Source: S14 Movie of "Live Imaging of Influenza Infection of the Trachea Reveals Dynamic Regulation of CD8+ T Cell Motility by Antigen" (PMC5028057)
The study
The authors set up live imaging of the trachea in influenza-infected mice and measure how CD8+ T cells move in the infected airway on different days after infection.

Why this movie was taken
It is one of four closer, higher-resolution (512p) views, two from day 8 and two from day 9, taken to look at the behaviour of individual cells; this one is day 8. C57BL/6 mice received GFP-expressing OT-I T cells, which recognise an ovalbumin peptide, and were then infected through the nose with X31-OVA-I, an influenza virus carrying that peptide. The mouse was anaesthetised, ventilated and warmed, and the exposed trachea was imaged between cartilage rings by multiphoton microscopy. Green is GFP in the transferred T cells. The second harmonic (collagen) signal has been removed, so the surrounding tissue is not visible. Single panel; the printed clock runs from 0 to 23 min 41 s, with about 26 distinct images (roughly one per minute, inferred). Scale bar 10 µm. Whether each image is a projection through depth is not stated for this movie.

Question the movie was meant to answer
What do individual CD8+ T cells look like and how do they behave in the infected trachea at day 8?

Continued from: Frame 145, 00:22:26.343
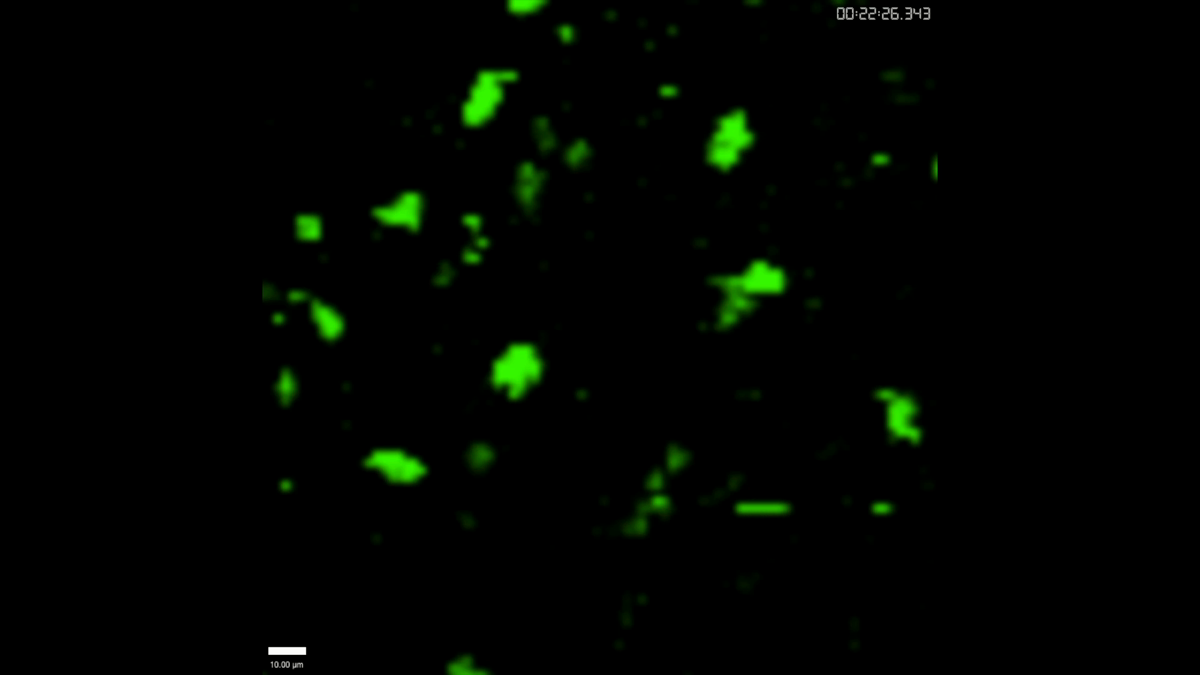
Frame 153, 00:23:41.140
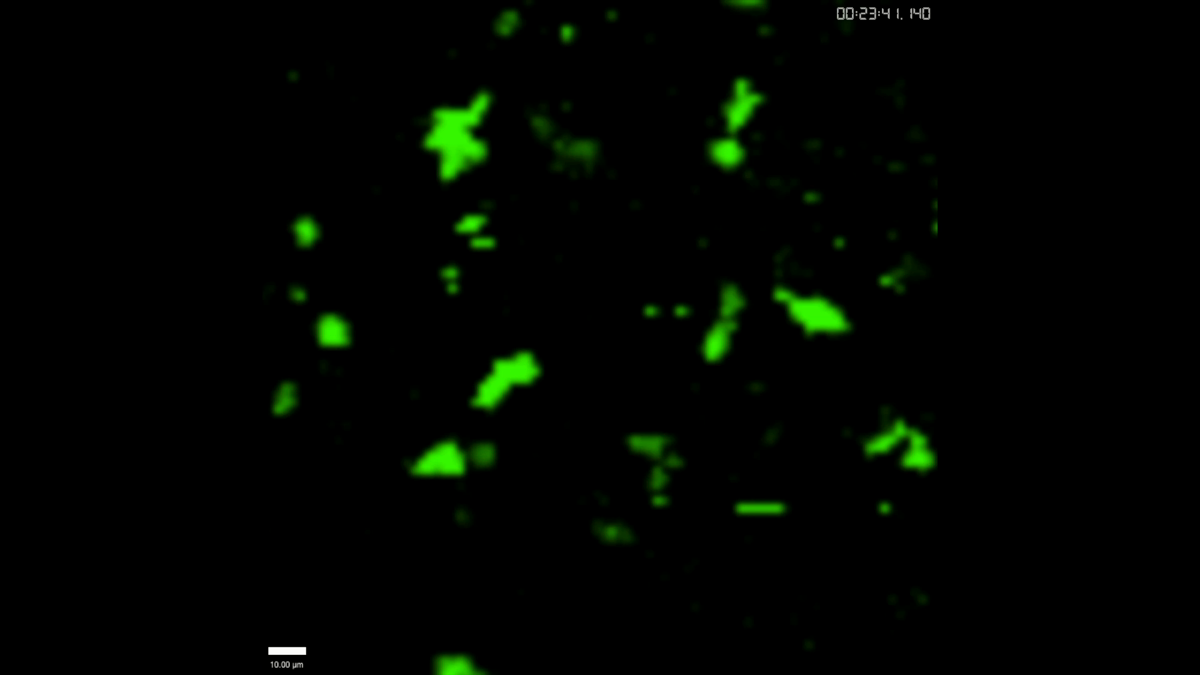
The T cells end the movie as they began, with runners meeting and parting around cells that hold their sites. The two upper wedges have been replaced by one branched mass about 25 µm long. Most simply, the lower one ran up to meet the other, covering roughly 15–20 µm along its broad-end heading, though depth overlap is possible. The upper-right mass has resolved into a forked cell and a compact one joined by a thin bridge, so both partners probably persisted.

The bright mid-field cell has moved another 17 µm (near 14 µm/min), its narrow tail behind. A lower cell has advanced about 12 µm, broad end first, and now abuts a stationary dim one. The settled compact cell that had drawn out a taper has rounded up again at the site it has held since the start, so it probed and withdrew without running.

The large central cell has stretched to about 21 µm, its centre shifting only about 4 µm and ending within about 2 µm of where it began. Its 24 minutes of reshaping in place fit sustained retention with active probing, but antigen engagement remains untested.

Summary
Virus-specific effector CD8+ T cells in the tracheal wall at day 8 combine crawling with local retention. From other work, actin pushes the front while actomyosin contracts the rear uropod (PMC13503823), and adhesion or antigen can hold a cell; none of these was labelled here. At 0:00 many cells were already irregular or polarised. From 1:15 some crawled while others stayed put, which rules out whole-tissue drift. Likely matches gave about 5–16 µm/min, with slow phases of 1–4 µm/min, turns and reshaping. One cell followed from 3:44 to 18:42 shows both modes: it crept and changed lobes until 13:43, then ran, covering about 70 µm net. Broad fronts and trailing tails were clear at 3:44–7:29 and 17:27–22:26. Cells met and parted repeatedly: a mass split by 3:44, a row formed at 8:44 and dispersed, a pair touched at 12:28 and separated by 14:58, and more contacts followed from 18:42 to the end. Throughout, a large central cell opened and filled notches, extended arms and withdrew them while its centre stayed within about 3–5 µm. Two compact cells on its side of the field barely moved, apart from brief reshaping in one. Cells also appeared and vanished, probably through depth.

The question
At day 8, individual T cells are mostly bright, irregular bodies about 8–20 µm long, either crawling with a front and tail or staying in place as compact or reshaping cells. Crawling is intermittent and contacts between T cells are brief. The field turns over fast: the area occupied by cells overlaps by only about 23–37% from one image to the next. In a day 9 view from the same study at the same interval, rounder cells overlap by about 60–71%, though this compares single fields. In related work, control day 9 cells in the trachea are likewise small and round (PMC5065200). The movie answers the question partly. Shape and the mix of behaviours are clear: compare the retained central and left-side cells at 0:00, 12:28 and 23:41, and see the tailed runners at 3:44, 6:14 and 17:27. Speeds and individual tracks are less secure, because cells often move about a body length between images about 75 s apart and cross in depth. Why cells stop, and whether they kill, is not shown, since targets and tissue are unlabelled.

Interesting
1. The large central cell reshaped for 24 minutes at one site, repeatedly extending an arm from the same side and withdrawing it, while its compact neighbours stayed mostly smoother. This could mean antigen-dependent probing versus quiet adhesion. In infected spleen, effector CD8+ T cells slow through both antigen-dependent and antigen-independent effects (PMC3063765), so either is plausible. I am confident of the behaviour, not the cause. Test with a calcium reporter, labelled infected cells, and MHC class I or integrin blockade.

2. Retention is graded and may be temporary. The longest-held cells lie in one part of the field, but an upper-right cell kept reshaping while moving only about 23 µm in 15 min, and a mid-field cell that had held its site since 11:13 began to run at 17:27. A local patch of antigen or adhesive matrix could retain some cells, but these cases argue against a single patch. Confidence in a patch is low, with few cells in one field. Test by mapping many fields against collagen, viral antigen and vessels.

3. T cells often met, sometimes against a stationary cell, and separated within about 1–4 minutes. This could be crowding, shared paths such as the neutrophil-laid chemokine trails reported in infected trachea (PMC5063845), or signalling between T cells. Repeated close approach is fairly certain; true contact is not. Test with faster, finer z-stacks, labelled neutrophils, two-colour transfers, and comparison with randomised tracks.

